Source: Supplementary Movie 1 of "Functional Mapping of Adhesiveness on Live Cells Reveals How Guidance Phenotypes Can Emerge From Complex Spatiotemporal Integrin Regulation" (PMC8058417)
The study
The authors use micron-size beads coated with integrin ligands, pushed by flow, to probe how adhesive different parts of the surface of live, crawling human T cells are. ICAM-1 is the ligand of integrin LFA-1, VCAM-1 that of VLA-4.

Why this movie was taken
It illustrates the bead assay. Primary human effector T lymphocytes (activated through CD3/CD28) crawl on an ICAM-1-coated flow channel at 37°C, and ICAM-1-coated magnetic beads are injected. Such cells are polarised, with a lamellipod at the leading edge and a uropod at the trailing edge. Single bright-field view, 10x objective, no fluorescent marker. The printed label gives the shear stress: 0.02 dyn/cm2 in the first frame, 20 dyn/cm2 (red) in the last. The methods instead describe 3 min at 0.02 then 1 min at 4 dyn/cm2, so the high value is uncertain. Acquisition was at 25 frames/s; many frames are repeats; playback speed, scale and flow direction are not stated for this movie.

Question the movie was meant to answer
How do beads and the cell interact, where on the cell, and does this differ between low and high flow?

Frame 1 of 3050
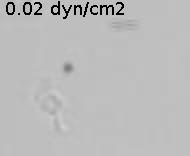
The subject is a human effector T cell crawling on ICAM-1, which its integrin LFA-1 binds. From other work on such cells, actin polymerisation pushes a thin lamellipod forward, LFA-1 couples the actin network to the substrate, and myosin II contraction pulls in the trailing uropod. LFA-1 switches between low- and high-affinity conformations and can cluster, so adhesiveness may differ from front to rear. A bead coated with ICAM-1 tests this on the exposed surface: flow brings it in, and it is held only if enough LFA-1 bonds form before drag carries it away.

The cell is already polarised, with a rounded body drawn out into a narrow tail with a swollen tip, most likely the uropod. A very faint zone bordering the body on the opposite side is probably the lamellipod, which is thin enough to give almost no bright-field contrast. The compact dark spot beyond that side is presumably a bead; it is clear of the visible cell outline, so no capture is evident yet. A streaked object farther away is probably another bead carried by the flow during the exposure. At 0.02 dyn/cm2, drag is weak and contacts last longer, which favours bond formation. One frame cannot confirm the crawling direction or whether the dark bead is moving.

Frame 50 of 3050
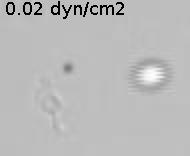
The T cell holds its polarised shape and its place: the body, tail and faint front zone keep their arrangement, and the small changes in the tail are no larger than the flicker between frames. This interval is probably only a few seconds, too short for an effector T cell to crawl a clear distance, so this does not mean it is arrested.

The dark bead also stays fixed, just beyond the probable lamellipod, while other objects drift past. It is therefore held, most likely by the channel surface through nonspecific sticking, since no contact with the cell is visible; an unseen thin lamellipod reaching it remains possible.

The streaked object did travel with the flow, which runs across the cell's long axis. A larger, defocused object now arrives from upstream the same way, probably a detached rounded cell or an out-of-focus bead above the surface. Nothing has yet tested LFA-1 on this cell.

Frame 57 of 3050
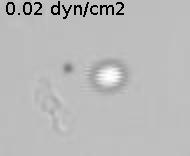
The T cell stays anchored and polarised while flow brings the large defocused object toward its probable front. The cell body and the faint zone ahead of it keep their places. The swollen tail tip looks slightly more open, but this is too small and brief to call uropod remodelling. Well under a second has probably passed, too little for actin-driven advance to show.

The incoming object covers a good part of a cell length without slowing, and a clear gap still separates it from the cell, so no LFA-1 bond is holding it. Its bright centre and dark ring fit a sphere out of focus, either a bead or a rounded cell. Because flow is faster away from the wall, its speed suggests it is travelling well above the surface. If so, it could pass over the front without touching the membrane, and a miss would say little about LFA-1.

The dark bead remains held, with no visible link to the cell.

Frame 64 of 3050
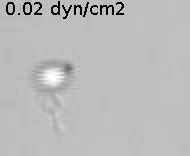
The T cell's probable lamellipod now lies beneath the large object, but this overlap does not show that LFA-1 has captured it. The object crossed the gap in a single step, and the unchanged position afterwards probably reflects repeated frames rather than arrest. Its edges still show the interlaced streaking of something moving fast, whereas a bond-held object should look sharp and stay put.

The dark bead keeps its exact place while the object's blurred rim overlaps it, which strengthens the view that the object is travelling at a different height, above the surface. If so, the membrane and the ICAM-1 on the bead are untouched by it, although a brief contact hidden by the blur cannot be excluded.

The cell body and tail stay anchored. The tail tip looks fainter and narrower, but so small a change in so weak an outline is not evidence of uropod contraction. The front itself is hidden for now; whether the object leaves downstream will decide between passage and capture.

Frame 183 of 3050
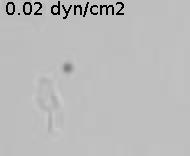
The T cell is reshaping: over this interval its front zone broadens from a narrow point to a blunt lobe, and its tail straightens into line with the body. Both changes build up gradually, so they are more than flicker. They fit a front pushed outward by actin while myosin-driven tension pulls the rear straight, though neither protein is visible. The front has gained width but little forward distance, and the tail base has hardly moved, so this is spreading more than net crawling, and LFA-1 attachments to the substrate presumably hold the cell meanwhile. The continuous outline joining front zone and body strengthens the view that this zone belongs to the cell.

The large object left without being held, which settles it as passage rather than capture. Another defocused object comes close beside the body and is also gone soon after, so LFA-1 on the exposed surface remains essentially untested. The dark bead stays fixed, with a gap still visible between it and the broadened front.

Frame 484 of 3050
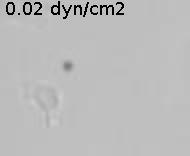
The T cell is probably turning: it withdraws its old front and builds a new one on the flank away from the dark bead. The blunt lobe noted earlier shortens first, leaving a rounder body, and a faint extension then appears on that flank and slowly widens into a veil joined to the body. It persists and grows, so it is more than flicker and fits a thin lamellipod. Actin polymerisation has presumably shifted to the flank while the old edge lost support, and new LFA-1 bonds to the ICAM-1 substrate would stabilise the veil. The earlier broadening was therefore not lasting forward spreading.

The tail also looks shorter while its base barely moves, consistent with myosin-driven retraction, though its weakly resolved tip makes this uncertain.

The dark bead shifts once, abruptly, by about a third of its diameter away from the cell, just as a fast object passes over it. It was therefore probably knocked, which means the channel holds it only loosely and later small shifts need not come from the cell. The wider gap makes LFA-1 capture less likely. Other objects pass without being held.

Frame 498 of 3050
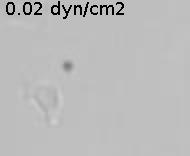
The T cell keeps its turned shape, with the thin veil on the flank away from the dark bead still joined to the body. The veil neither advances nor collapses, so it is probably a stable lamellipod held by LFA-1 bonds to the substrate, although only a few distinct images separate these two moments.

The rear is where the cell looks different: the dark line of the tail shortens, and a compact bright spot settles beside its end. This fits a uropod gathering into a rounder knob that focuses light, as myosin II contraction would produce. The spot already existed as a diffuse patch, however, and part of its sharpening may be image compression catching up, so retraction remains probable rather than shown.

The dark bead stays put with its gap to the cell intact, and no other bead reaches the membrane, so LFA-1 on the exposed surface is still untested.

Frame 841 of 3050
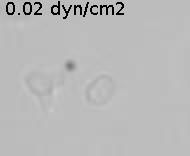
The T cell is now crawling: its body advances into the area where the flank veil had spread, and its tail follows. The veil first lengthens the front and is then taken up into a broader, rounder body, while the bright tail tip moves forward steadily. This fits actin-driven protrusion held by new LFA-1 bonds, with myosin II drawing in the rear. It confirms which end is the rear and supports the retraction suspected earlier. The turn was only partial, since the path combines the old heading with a drift toward the flank. The bright knob at the tail persists for most of this interval before fading to a faint taper; other work finds the uropod of T cells on ICAM-1 lifted off the surface (PMC10651737), which would give such a knob.

Partway through, a rounded cell carried by the flow stops against the flank between the tail and the dark bead, stays a few seconds and then leaves downstream. This is a transient arrest, perhaps mere obstruction; it does not show LFA-1 binding.

Late on, a faint patch grows on the flank facing the dark bead, probably a second protrusion. As it nears the bead, the bead shifts upstream by about a quarter of its diameter, so the patch may have touched it, though passing objects also nudge this loosely held bead. The oval object now approaching is another rounded cell, still drifting downstream.

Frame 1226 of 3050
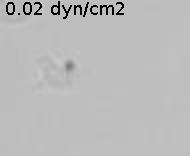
The T cell crawls toward the dark bead and meets it, reversing its earlier turn away. The faint patch on the bead-facing flank spreads beneath the bead, and the body then moves steadily the same way, so the patch was a real protrusion, probably actin-driven and held by new LFA-1 bonds to the substrate. The tail lags along the opposite side and then shortens quickly, leaving a small knob, as expected when myosin II contraction draws in the uropod.

The bead now sits on the edge of the advancing front, with no gap. It first shifts slightly ahead of the cell, then drifts back by a fraction of its diameter as the cell advances. That could mean the membrane has gripped it and rearward actin flow is pulling it, but a loosely stuck bead being nudged would look similar. Overlap alone does not show LFA-1 binding.

The rear meanwhile gets a first test. Another bead drifts in slowly, swerves around the tail tip, apparently brushing it, and returns to its line downstream without stopping. Contact with the uropod, if there was any, therefore did not lead to capture, though a single brush is weak evidence. The oval neighbour presses briefly beside the body and also leaves.

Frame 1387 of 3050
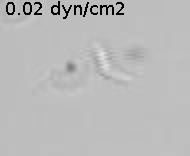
The T cell keeps crawling and carries its front past the dark bead. A faint patch spreads ahead of the bead and merges with a broader, rounder body, while the old rear edge withdraws and leaves a thin tail. This is probably actin-driven protrusion on LFA-1 anchorage, followed by myosin-driven retraction of the rear.

The bead now lies on the cell's flank, behind the leading edge. It barely moves until a late shift, well under its own diameter, toward the cell and in the crawling direction. A rounded object drifts the opposite way, so steady flow probably did not cause this shift. Cell traction on a gripped bead would explain it, and a membrane-bound bead can stay almost still over substrate-anchored actin; a bead stuck to the channel and nudged remains possible.

The cell is therefore heading upstream. T cells on ICAM-1 do this under stronger shear, but here the drag is weak, so chance is likely. The bright, streaked object is moving fast ahead of the front and shows no capture.

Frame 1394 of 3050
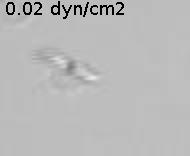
The T cell shows no resolvable crawling or reshaping in this fraction of a second. Its faint rear rim keeps its place, while a passing object now hides the front.

That object has moved downstream from ahead of the front to lie over the cell and the dark bead, supporting the earlier reading that the cell heads upstream. It remains streaked, as expected of something still moving, so the overlap is not evidence that LFA-1 has captured it. Its angled outline has also become more stretched and diagonal, probably because it is an irregular body, such as debris or a deformed cell, tumbling in the shear, although motion during exposure could distort it too.

The dark bead holds its position beneath it. Either the object passes above without touching, or the bead is attached firmly enough to resist a brief contact; neither shows whether the membrane or the channel holds it.

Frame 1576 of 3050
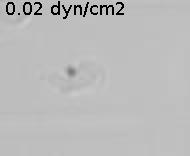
The T cell stretches along the flow axis: its front spreads upstream while a faint tail lengthens behind. The veil ahead of the body widens gradually into a broad curved rim. This fits actin-driven protrusion on LFA-1 anchorage, while the rear lags before its next retraction.

The dark bead drifts slowly and steadily inward, by about a third of its diameter. This motion runs across the flow, and the bead scarcely moves along it, so drag cannot easily explain it. The case that the membrane has gripped the bead is stronger. LFA-1 bonds to its ICAM-1, coupled to inward-flowing actin, would produce such a drift, although a bead loosely stuck to the channel and dragged remains possible.

The streaked object leaves, so it was passing. Another irregular body arrives more slowly, probably nearer the wall, briefly overlaps the front and is then no longer visible there. The faint rim preceded it, so the rim belongs to the cell. A blurred bead also passes without capture.

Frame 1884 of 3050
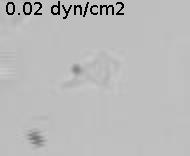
The T cell crawls further upstream and now clearly pulls the dark bead with it. Its front advances as a broad fan, while the old rear rim withdraws and gathers into a narrow, dark tail, probably the uropod. The tail tip moves up faster than the front advances, so the cell shortens slightly along its path instead of stretching. This fits actin-driven protrusion on LFA-1 anchorage, with myosin II drawing in a rear that offers little resistance; other work finds that T cells crawling on ICAM-1 adhere by the lamellipod and carry the uropod detached (PMC10651737).

The bead first stays still, then shifts gradually upstream by about half its diameter. Flow cannot push it that way, so the cell must supply the force, which strengthens the case that the membrane has gripped it. The front moves farther, however, so the bead slips rearward relative to the cell into the notch where body meets tail. That is expected if the bead is coupled to actin flowing back from the front. The earlier inward drift did not continue and partly reverses. Binding through LFA-1 rather than nonspecific sticking is likely but unproven.

A streaked bead passes close beside the body without being held.

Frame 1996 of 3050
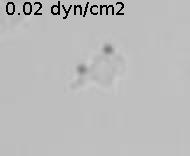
The T cell has probably captured a bead at its front, the first such event in the movie to look convincing. A bead arrives steadily from upstream, veers aside as it meets the edge of the front fan, slides about one diameter along the flank at roughly half its approach speed, and then stops abruptly. It stays in place for the rest of the interval, settling only about a tenth of its diameter toward the body. A full stop beside the cell fits LFA-1 binding the bead's ICAM-1, since weak drag leaves time for bonds to form; the sideways veer alone could be the bead being steered around the cell. Arrest on the channel right beside the flank is not yet excluded.

Meanwhile the rear catches up: the tail shortens steadily while the front edge hardly advances, fitting myosin-driven uropod retraction. The first bead moves upstream by about half its diameter, now roughly keeping pace with the body instead of slipping back. Its repeated motion against the flow makes membrane attachment the likeliest explanation.

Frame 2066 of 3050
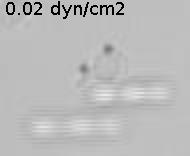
The T cell still holds the second bead on its flank, which does not move measurably throughout this interval although it arrived with the flow. LFA-1 binding its ICAM-1 would explain this. Staying still while the body edges forward is expected of a bead coupled to actin that is anchored to the substrate, although sticking to the channel beside the cell could look the same.

The first bead behaves differently: it creeps upstream by about a quarter of its diameter while the tail beside it shortens and the body rounds up. The rear is therefore probably still being pulled in by myosin II, taking this bead along, while the front gains little ground.

A faint rounded object upstream is seen only briefly and is not captured. The strongly streaked objects crossing below the cell are moving fast, probably well above the surface, and neither held bead shifts as they pass.

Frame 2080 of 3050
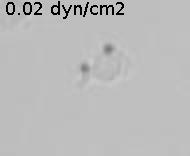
The T cell keeps its rounded body and both beads through this brief interval, with no clear advance of the front. The two fast objects have left without being held, as expected if they travelled well above the surface, and a faint streak that briefly crosses between the two beads also disappears. None of these passages dislodges either bead.

The first bead, beside the tail, moves upstream by roughly a tenth of its diameter and stays there. Alone this is close to the limit of what can be measured, but it continues the earlier creep against the flow and fits a membrane-bound bead carried by the rear as myosin II contraction draws it in. The short tail still trails below this bead, so retraction is incomplete.

The second bead does not move, which adds a little to the case for capture. Firm LFA-1 bonds to its ICAM-1 remain the likeliest reason, but at 0.02 dyn/cm2 drag is so weak that even a few bonds, or nonspecific sticking, could hold it.

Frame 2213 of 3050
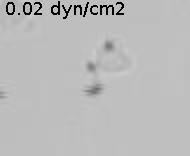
The T cell resumes crawling upstream while turning toward the side carrying the second bead. Its body fills the area of the faint front veil and narrows to a blunt point, and the opposite flank draws in by about one bead diameter. This fits actin-driven protrusion, with myosin II contraction pulling in the side being left.

The second bead, until now still, moves gradually across the flow by about a third of its diameter, the same way as the turn. Flow cannot easily push it sideways, so it is probably held by the membrane, which weakens the alternative of sticking to the channel. LFA-1 binding its ICAM-1 remains likely, though not proven.

The first bead travels steadily upstream by over half its diameter, as a bead carried by the rear would. The thin tail beside it swings and moves along too, but barely shortens, so the uropod is being towed more than absorbed.

A streaked bead or particle has just reached the tail tip; it still appears to be moving, so capture there cannot be judged.

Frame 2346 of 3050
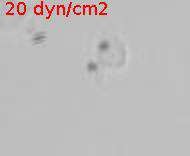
The T cell keeps hold of both beads as the label jumps to 20 dyn/cm2, and neither bead jerks at the switch. This need not mean strong bonds: the flow may still be building up. A particle now downstream has only a short streak and travels about six times faster than the second bead did on its arrival, far short of the increase that the label implies, although speed also depends on height above the surface. Firm or clustered LFA-1 bonds to bead ICAM-1 could hold both beads, but so could nonspecific sticking.

The cell stays anchored but loses its upstream point: the front edge draws back gradually by about half a bead diameter, leaving a rounder body. Drag may be pressing on the thin front, or actin protrusion may simply have paused.

The second bead, nearer the front, drifts downstream by a similar distance, most of it late. It may move with the retreating membrane, but the late quickening also fits slow yielding of its bonds under rising drag. The first bead and thin tail barely move, so the rear is not being swept away. The particle at the tail left uncaptured.

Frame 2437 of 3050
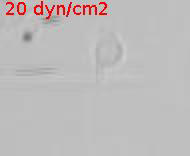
The T cell loses both beads but keeps its own grip on the channel, so its contact with the substrate outlasts either bead contact. The second bead, nearer the front, does not simply vanish: it slides downstream by nearly one diameter, faster and faster, to the downstream edge of the body, and is then gone, with a streak just downstream that is probably this bead. The body does not slide with it, so the bead moved over or away from the membrane. Accelerating slip fits LFA-1/ICAM-1 bonds failing one after another, though rolling or a stretching membrane tether would look alike.

The first bead stays beside the tail longer, creeps about a sixth of its diameter, mostly toward the tail tip, and then also vanishes, leaving a long streak. That streak shows flow many times faster than during bead arrival. Loss of nonspecific sticking or spontaneous release at the rear cannot be excluded.

The body rounds and its upstream edge draws back slightly, while the thin tail persists. The later tail-side loss does not show stronger adhesion there, because that contact was older. The bead now stationary downstream arrived before either loss and stopped at the tip of what is probably another cell's protrusion, so that cell may have captured it; arrest on the channel is also possible.

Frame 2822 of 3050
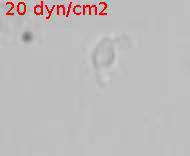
The T cell keeps its grip under the raised flow and reorganises rather than being swept off. Its upstream edge draws in by about half a bead diameter early on and then holds, while the downstream edge barely moves. The body narrows along the flow and lengthens across it, so the rounding noted last time was brief. Drag may favour this narrower form, but withdrawal of a protrusion by the cell itself would look the same.

The end opposite the tail first extends as a faint lobe, then shrinks back, and a faint patch appears beside it on the upstream side. This is probably a new actin-driven lamellipod, perhaps starting another upstream turn, although it is too recent to exclude a passing blur. The tail persists and becomes broader and brighter, so the uropod stays unretracted.

No bead is recaptured. A long streak crosses the cell without stopping, as expected when contacts are too brief for LFA-1 bonds. The downstream bead keeps its place beside the probable neighbouring cell, so a contact of this size can withstand this flow, whether it is made with that cell or with the channel.

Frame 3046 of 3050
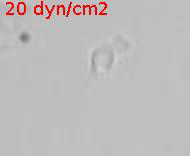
The T cell contracts from both ends without losing its grip. The long tail shortens steadily to a stub, and its bright knob first sharpens, then fades as it meets the body. This fits myosin II at last pulling in the uropod that had stayed extended. The opposite end also draws back, by about one bead diameter, so the body becomes compact and round rather than crawling forward. Drag cannot easily explain shortening across the flow; a contraction by the cell is likelier.

The upstream patch persists and gains contrast, so it was not a passing blur. It is probably a lamellipod still joined to the body, but its outer edge does not advance, so an upstream turn is not shown.

No bead is recaptured. The downstream bead creeps about a third of its diameter with the flow, then stops. It lies against the probable neighbouring cell, so either that cell moved it or its contact yielded slightly. The movie ends with LFA-1 presumably anchoring the cell through many substrate bonds, after flow removed both beads; it does not settle whether front or rear adhered more strongly.

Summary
The T cell crawls on ICAM-1, probably by pushing actin-driven protrusions forward on LFA-1 bonds and drawing its tail in by myosin II contraction; no marker shows these molecules. Times are frame numbers because many frames repeat; the low and high parts last 2250 and 800 frames, close to the 3 min and 1 min of the methods. Up to frame 498 the cell mostly reshapes and turns. By 841 it is crawling, and between 841 and 1226 it reaches a bead that was resting loosely on the channel. It passes this bead by 1387, then carries it upstream by about two bead diameters (1576–2251), the bead ending beside the tail. A second bead arrives with the flow, meets the front and stops on the flank by 1981. By 2080 the body has moved roughly three body diameters. The label changes to 20 dyn/cm2 at about 2250. The second bead slides downstream and is lost by 2371, the first by 2437. The cell remains attached, pulls in both its tail and the opposite end by 3046, and keeps a small upstream protrusion.

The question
The movie answers the question partly. At low flow, beads are held at both ends: one arrives at the front and stops on the flank (1981–2213), while the other is met by the front and ends beside the tail (1226–2251). Their movement with the cell, against or across the flow, is the best evidence for membrane attachment. Both first contacts were made at or near the front, whereas a bead that swerved around the tail tip (985–1009) was not held. This agrees with a more adhesive front, but with so few events it is only a hint. At high flow both beads detach by 2437, the front-side bead first and after an accelerating slide, while the cell stays, so the interaction appears to depend on flow. The movie does not rank front against rear: there are only two held beads, of different contact age, and no blocking control. ICAM-1 beads also leave the tail of a swimming cell without flow in Supplementary Movie 2, so the tail-side loss may not need force. LFA-1 binding is likely but unproven. Departing beads move some ten to twenty times faster than arriving ones, far less than the label's thousandfold, though speed depends on height; the force reached is uncertain. A third bead stopped after the label change against what is probably another cell.

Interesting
First, the first bead falls from the front to the tail junction while still being pulled upstream (1387–1884). Its LFA-1 contact may couple to rearward-flowing actin, which is known to pull on ligand-bound LFA-1 in migrating T cells (PMC5725580); ICAM-1 beads also travel to the tail in Supplementary Movie 2. I am moderately confident of the movement, less of the cause. Tracking beads with labelled actin, with and without latrunculin or LFA-1 blockade, would test this.

Second, the cell heads upstream at very weak shear (1387–2213). T cells on ICAM-1 do this at several dyn/cm2 and above, perhaps steered by a detached uropod (PMC10651737). Here it could be flow sensing or chance; with one cell, I favour chance. Reversing the flow and tracking many cells, with and without beads, would separate these.

Third, after the flow rises, the cell draws in its tail and opposite end without detaching (2822–3046), mostly across the flow. This suggests active contraction, perhaps triggered by shear or bead loss, though a normal crawling cycle is possible; confidence is low. Calcium imaging, myosin inhibition and shear steps without beads would test it.

